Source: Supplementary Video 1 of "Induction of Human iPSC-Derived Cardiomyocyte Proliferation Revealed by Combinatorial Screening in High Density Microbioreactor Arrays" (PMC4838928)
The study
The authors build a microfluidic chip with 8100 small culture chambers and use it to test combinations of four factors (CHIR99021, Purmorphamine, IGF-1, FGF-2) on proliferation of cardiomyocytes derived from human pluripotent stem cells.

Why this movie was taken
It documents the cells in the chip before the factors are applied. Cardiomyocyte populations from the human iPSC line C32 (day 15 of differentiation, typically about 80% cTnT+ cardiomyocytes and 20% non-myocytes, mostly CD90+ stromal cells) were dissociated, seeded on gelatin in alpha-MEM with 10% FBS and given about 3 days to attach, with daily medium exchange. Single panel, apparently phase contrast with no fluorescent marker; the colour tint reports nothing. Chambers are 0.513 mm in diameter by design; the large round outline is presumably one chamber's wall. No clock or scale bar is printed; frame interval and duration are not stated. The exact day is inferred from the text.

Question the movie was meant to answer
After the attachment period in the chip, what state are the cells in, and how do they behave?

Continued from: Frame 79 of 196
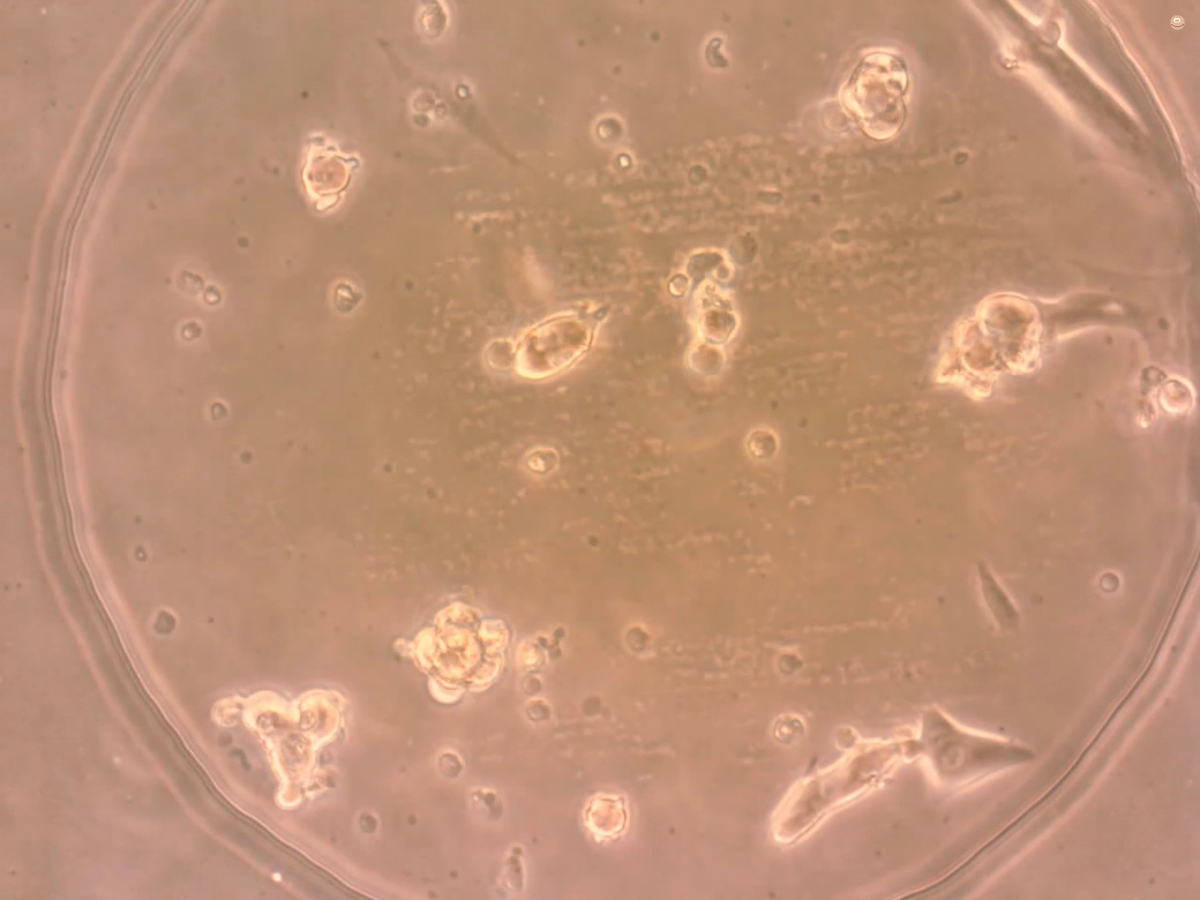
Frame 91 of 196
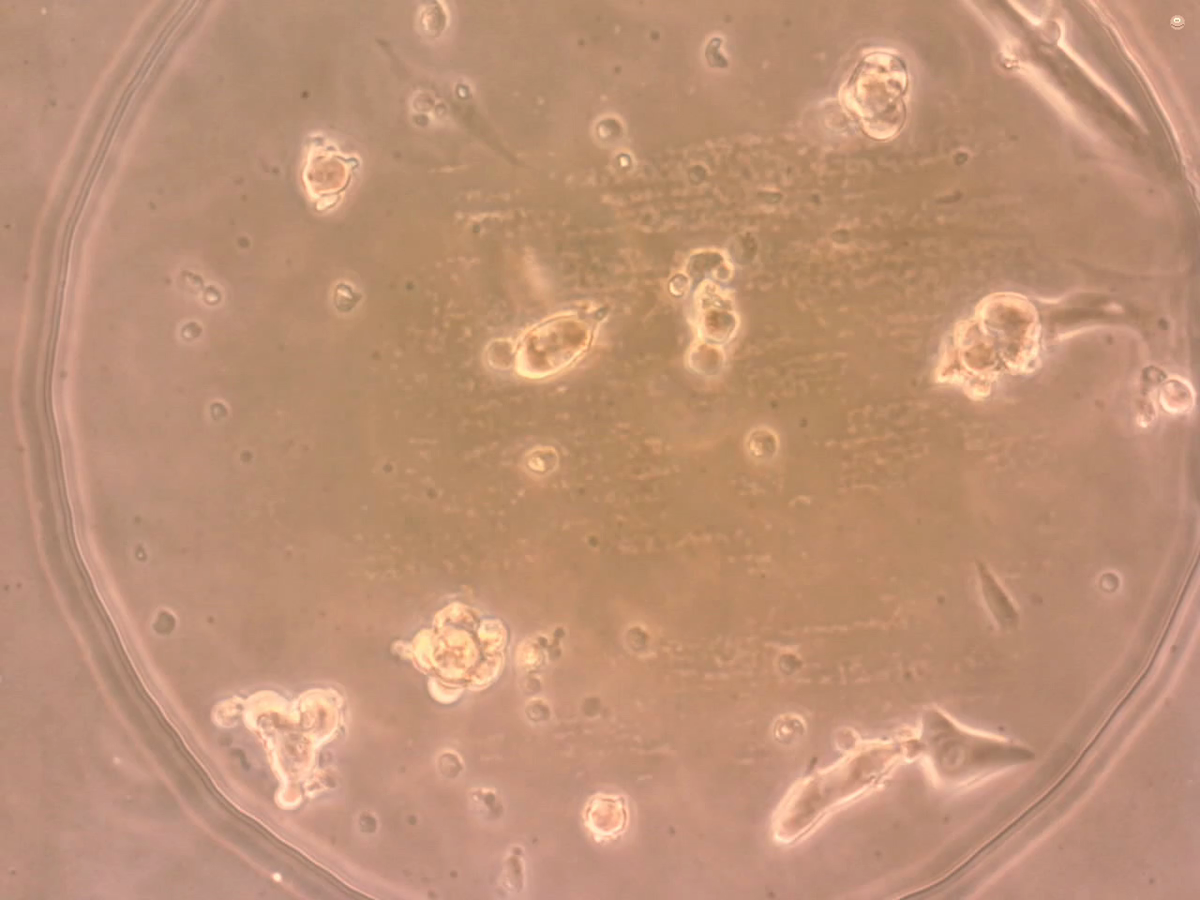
Four groups contract within this interval. The elongated-triangular pair and the heart-shaped clump complete their shortening at about frames 79 to 80 and hold it, the heart-shaped clump tightening further near frame 84. The small compact clump across the chamber shortens slowly over about frames 79 to 83. The rosette contracts at about frame 84, its lobes shifting again toward the small projecting lobe, and is still contracted at frame 91. The wall-side clump goes the other way, relaxing by frame 80.

The rosette and the heart-shaped clump are thus contracting, not recoiling: their myofibrils shorten, presumably under raised calcium, and pull the rounded lobes into a new arrangement. Nearby loose bodies and the chamber wall show no matching shift.

The overlap could suggest that the chamber is becoming coupled. The wall-side clump's opposite movement and the different starting frames argue against this. With several independent rhythms, occasional overlap is expected.

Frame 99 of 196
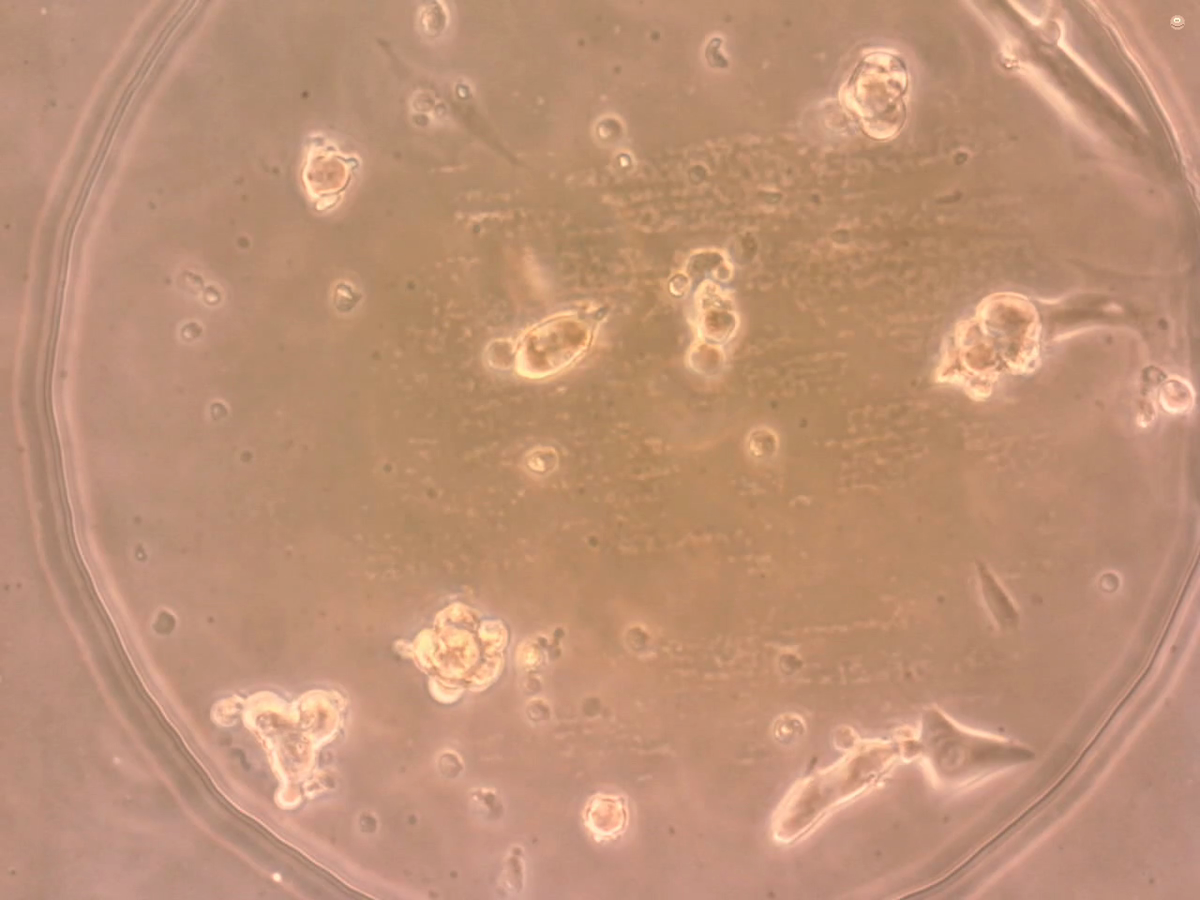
The cell groups that overlapped in contraction relax almost together. The elongated-triangular pair recoils at about frames 91 and 92, the heart-shaped clump at 92 and 93, and the rosette between about 92 and 95, its lobes returning to their resting arrangement. Each return to the earlier shape suggests elastic recoil as calcium is cleared and cross-bridges detach.

The wall-side clump then begins to contract at about frames 96 to 98, while the others are at rest. It shortens roughly 27 frames after its previous beat, an interval that has hardly changed so far, so this group has the steadiest rhythm in the chamber. The small compact clump stays near rest until the very end.

The common relaxation does not require coupling, because the groups had started at different times and their holds simply ended close together. The lone spindle and the loose bodies remain still.

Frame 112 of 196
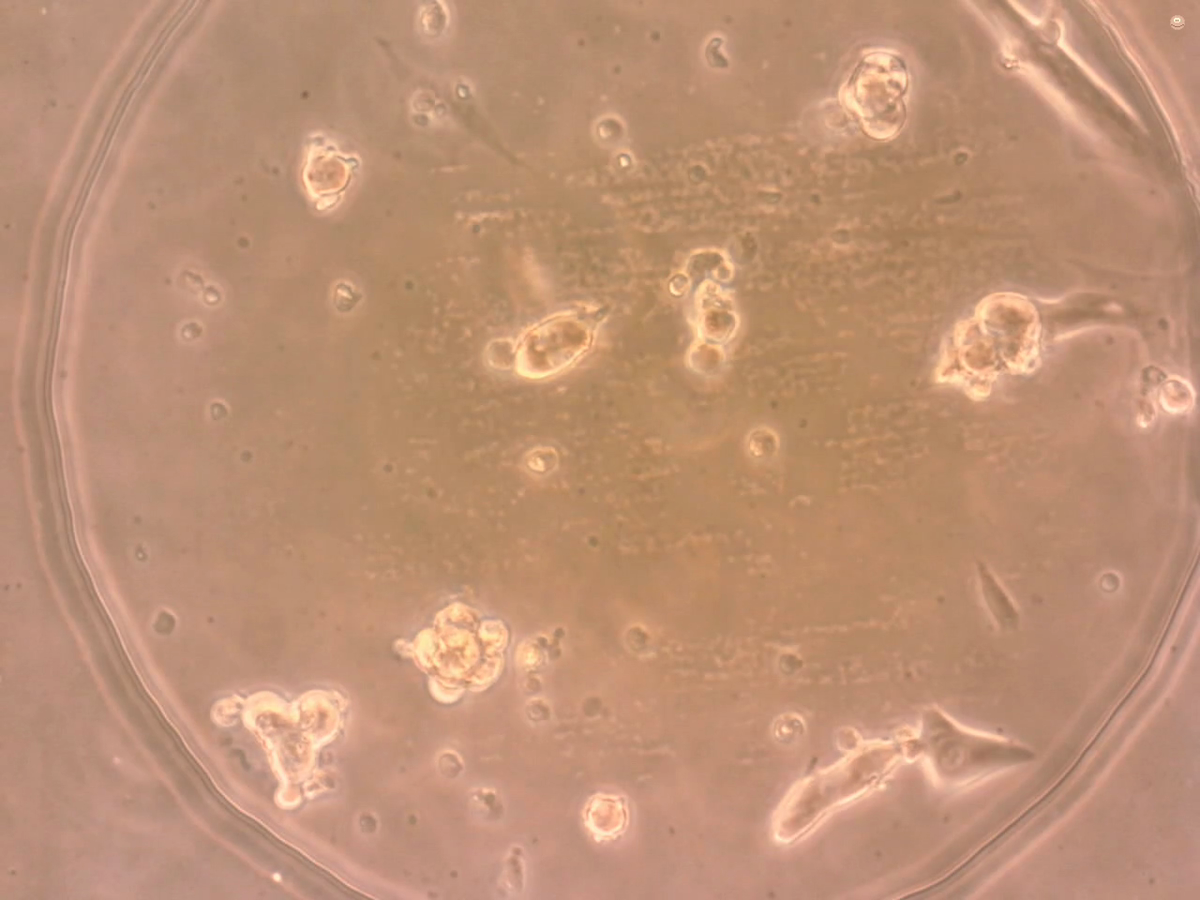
The wall-side clump finishes a contraction and the elongated-triangular pair starts one. The wall-side clump stays shortened until about frames 106 to 108 and then relaxes. The small compact clump across the chamber gives a slow, weak twitch over the same time, from about frame 99 to 108. At frames 109 to 111 the pair contracts: the contact and the round body on the elongated cell move toward the triangular cell, and the triangular cell's near edge draws inward.

This is about 31 frames after the pair's last contraction, compared with 22 frames before that, so its rhythm varies more than the wall-side clump's. Variable timing is plausible in a small group with few coupled members to average out fluctuations in pacemaker current.

The elongated cell again lengthens slightly instead of shortening, so the pull most likely comes from the triangular cell or the junction. The rosette and the heart-shaped clump rest, and the lone spindle stays still.

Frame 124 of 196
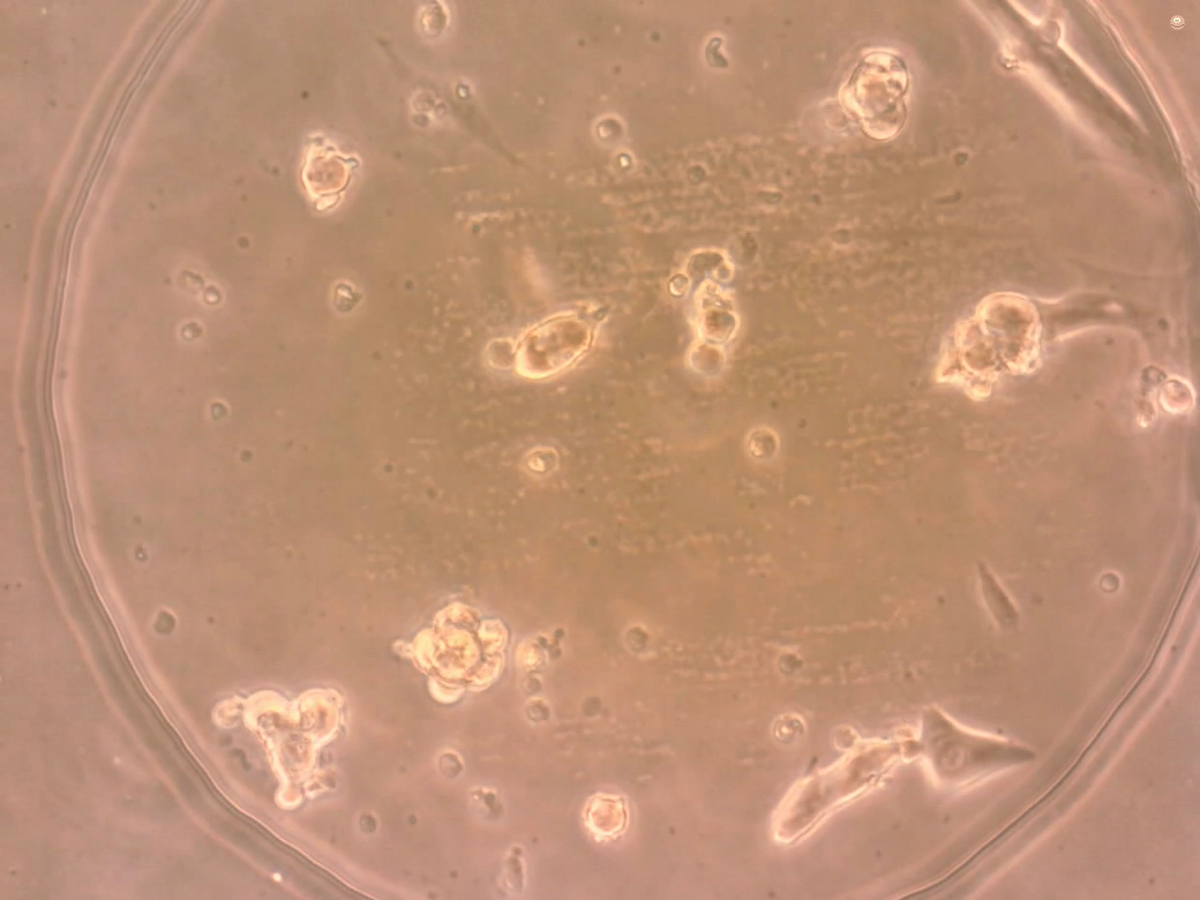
The elongated-triangular pair relaxes at about frames 117 to 120, the contact and the attached round body moving back away from the triangular cell. As it lets go, the heart-shaped clump and the small compact clump contract at about frames 119 and 120. The rosette follows at 122 to 124, and the wall-side clump begins to shorten at frame 124.

The pair's twitch has lasted about eight frames, roughly a quarter of a second at an assumed 30 frames per second. Single human iPSC-derived cardiomyocytes filmed elsewhere take longer, about 0.4 to 1 second, to shorten and relax (PMC3984432), so the real frame interval may be longer than I assumed. The rhythm and duration in seconds should be held loosely.

The heart-shaped clump and the rosette now beat close together again, as they did one cycle earlier. Their intervals, about 40 and 39 frames, match here but did not match before, so similar rates remain likelier than coupling. The loose bodies between them stay still.

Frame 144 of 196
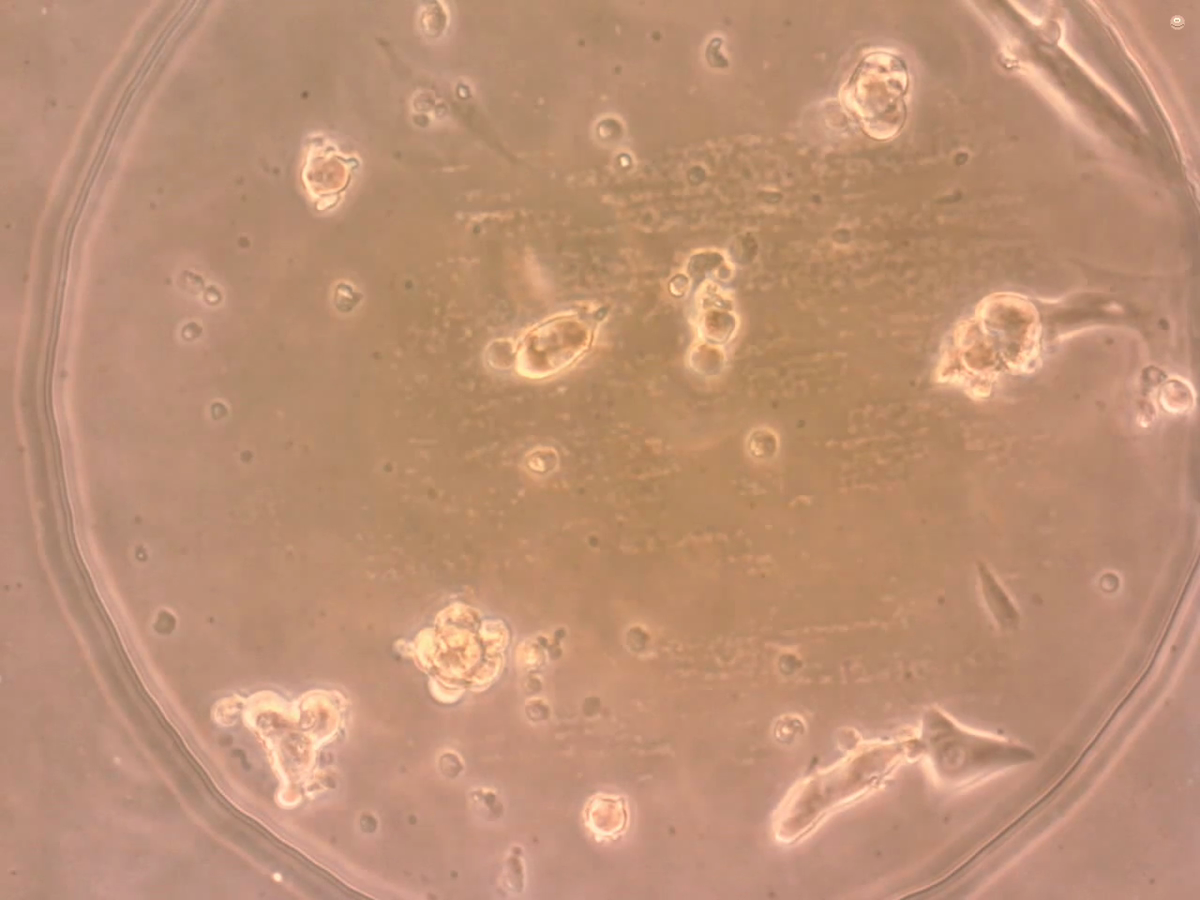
Two groups relax together and two others then contract. The heart-shaped clump and the rosette, which were both held in contraction, let go at the same frame, about 132, and the wall-side clump follows at 133 to 135. The small compact clump had already relaxed by 127 and twitches again at frame 140. The elongated-triangular pair contracts between about frames 138 and 141, drawing the contact and attached round body toward the triangular cell, and is still contracted at frame 144.

The pair's contraction comes about 29 frames after its last one. Its shape repeats each time: the contact moves by a little over a micrometre, the far tip of the triangular cell stays fixed and the elongated cell is pulled straighter. Such repetition is what calcium-triggered twitches in fixed myofibrils should give, and membrane remodelling would not.

The heart-shaped clump and the rosette are close neighbours, so their joint relaxation deserves watching, but one coincidence does not show a connection.

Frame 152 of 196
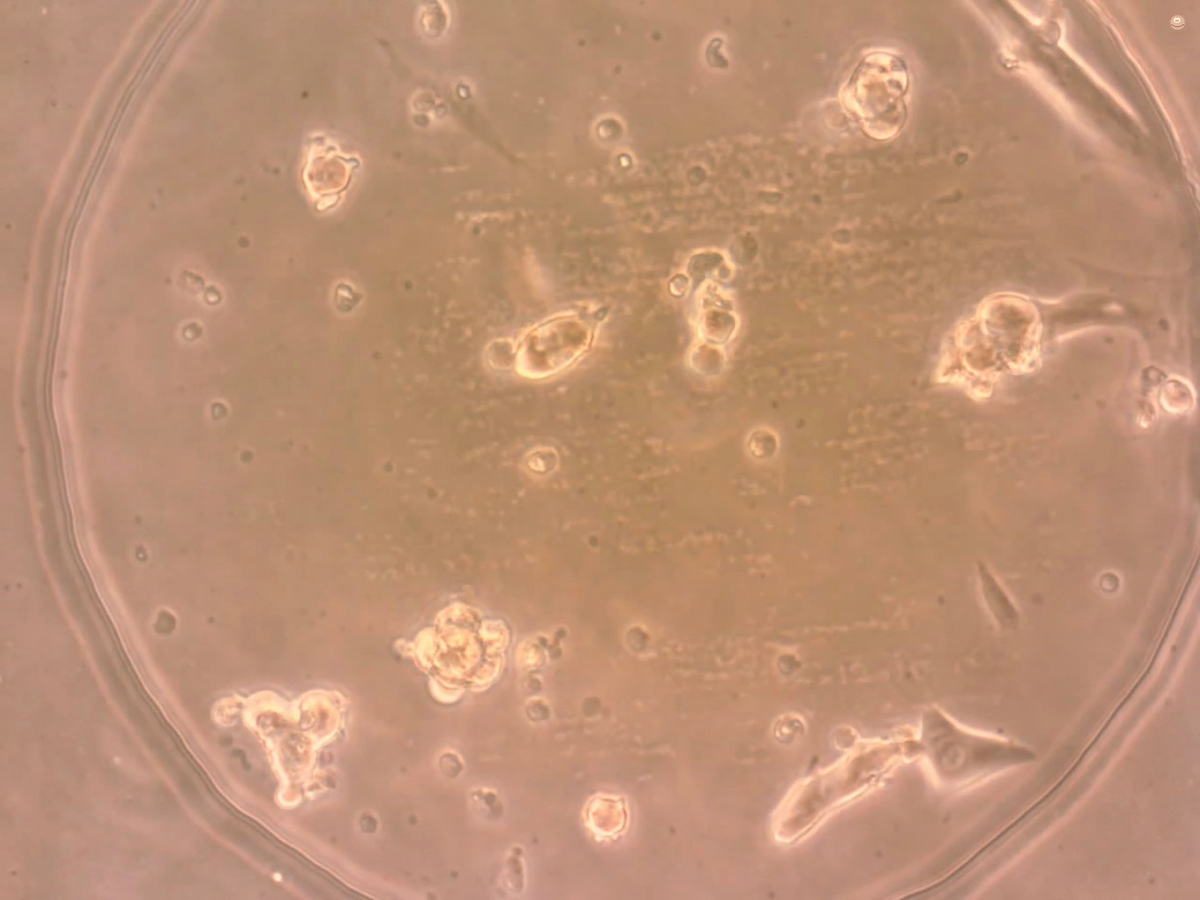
The elongated-triangular pair completes a contraction cycle. It stays shortened to about frame 147 and recoils in steps between frames 148 and 151, the contact and attached round body moving away from the triangular cell to their earlier resting places. From the start near frame 140, the twitch lasts about ten frames.

The small compact clump across the chamber also relaxes, at about frames 146 to 148. The wall-side clump contracts at frames 151 and 152, just as the pair finishes. These two groups have nearly the same average interval, 27 to 28 frames, but they have usually beaten in alternation. Two uncoupled pacemakers with similar rates can hold such a phase difference for many beats, so alternation alone is no sign of communication.

The rosette and the heart-shaped clump rest. The triangular cell's tip remains anchored while its near edge moves out, as expected when a shortened cell lengthens again.

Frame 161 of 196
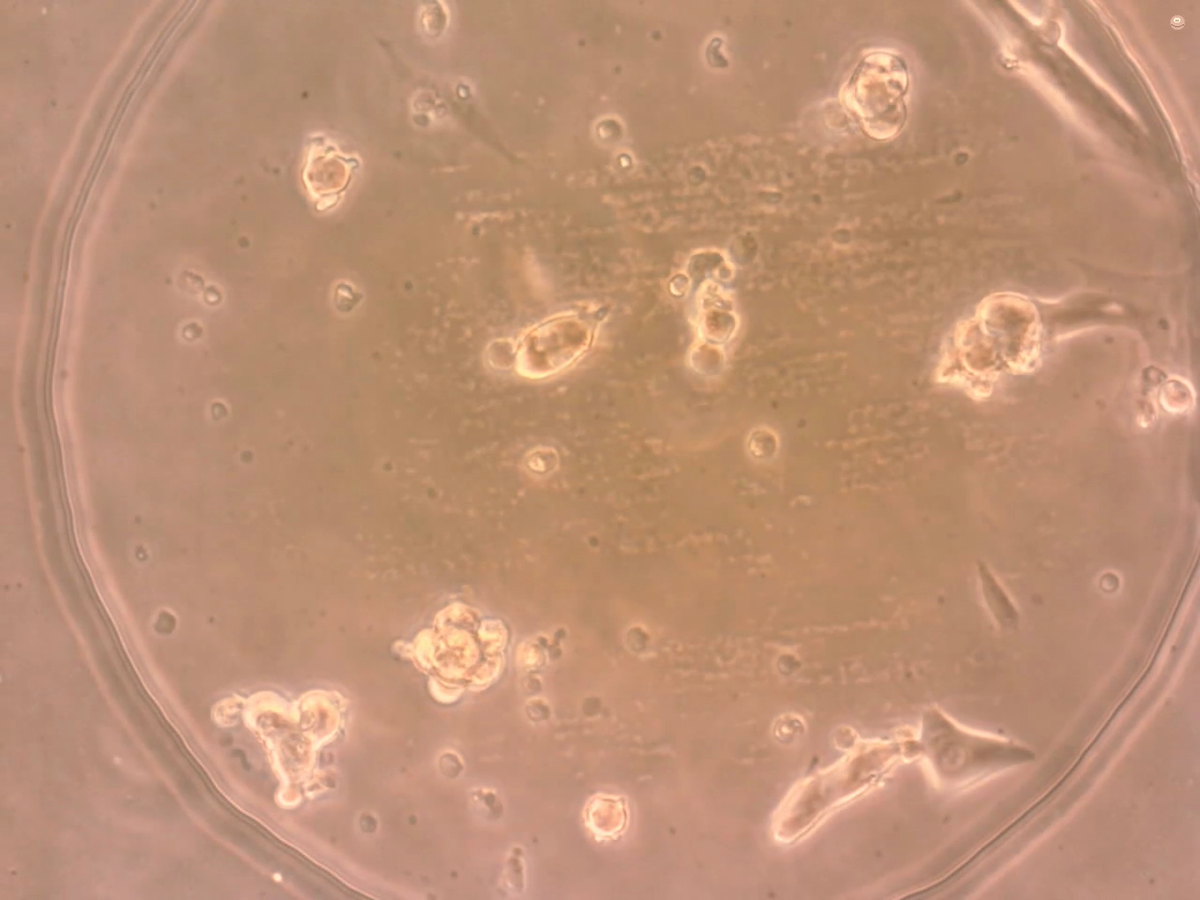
The wall-side clump is the active group. It holds its contraction through most of the interval, with its rounded cells and flattened neighbour drawn together, and relaxes from about frame 160. The rosette contracts at frames 159 and 160, about 36 frames after its last beat.

The elongated-triangular pair is at rest between beats, keeping the outline it regained by frame 151. A brief twitch and a longer pause are what spontaneous firing should give: calcium has probably been cleared from around the myofibrils, while slow pacemaker currents bring the membrane back toward threshold. That part is inferred, because phase contrast shows only the mechanical rest.

The small compact clump and the heart-shaped clump also rest. At the pair's average interval so far, about 28 frames, its next contraction should come near frame 168, which makes a test of regularity.

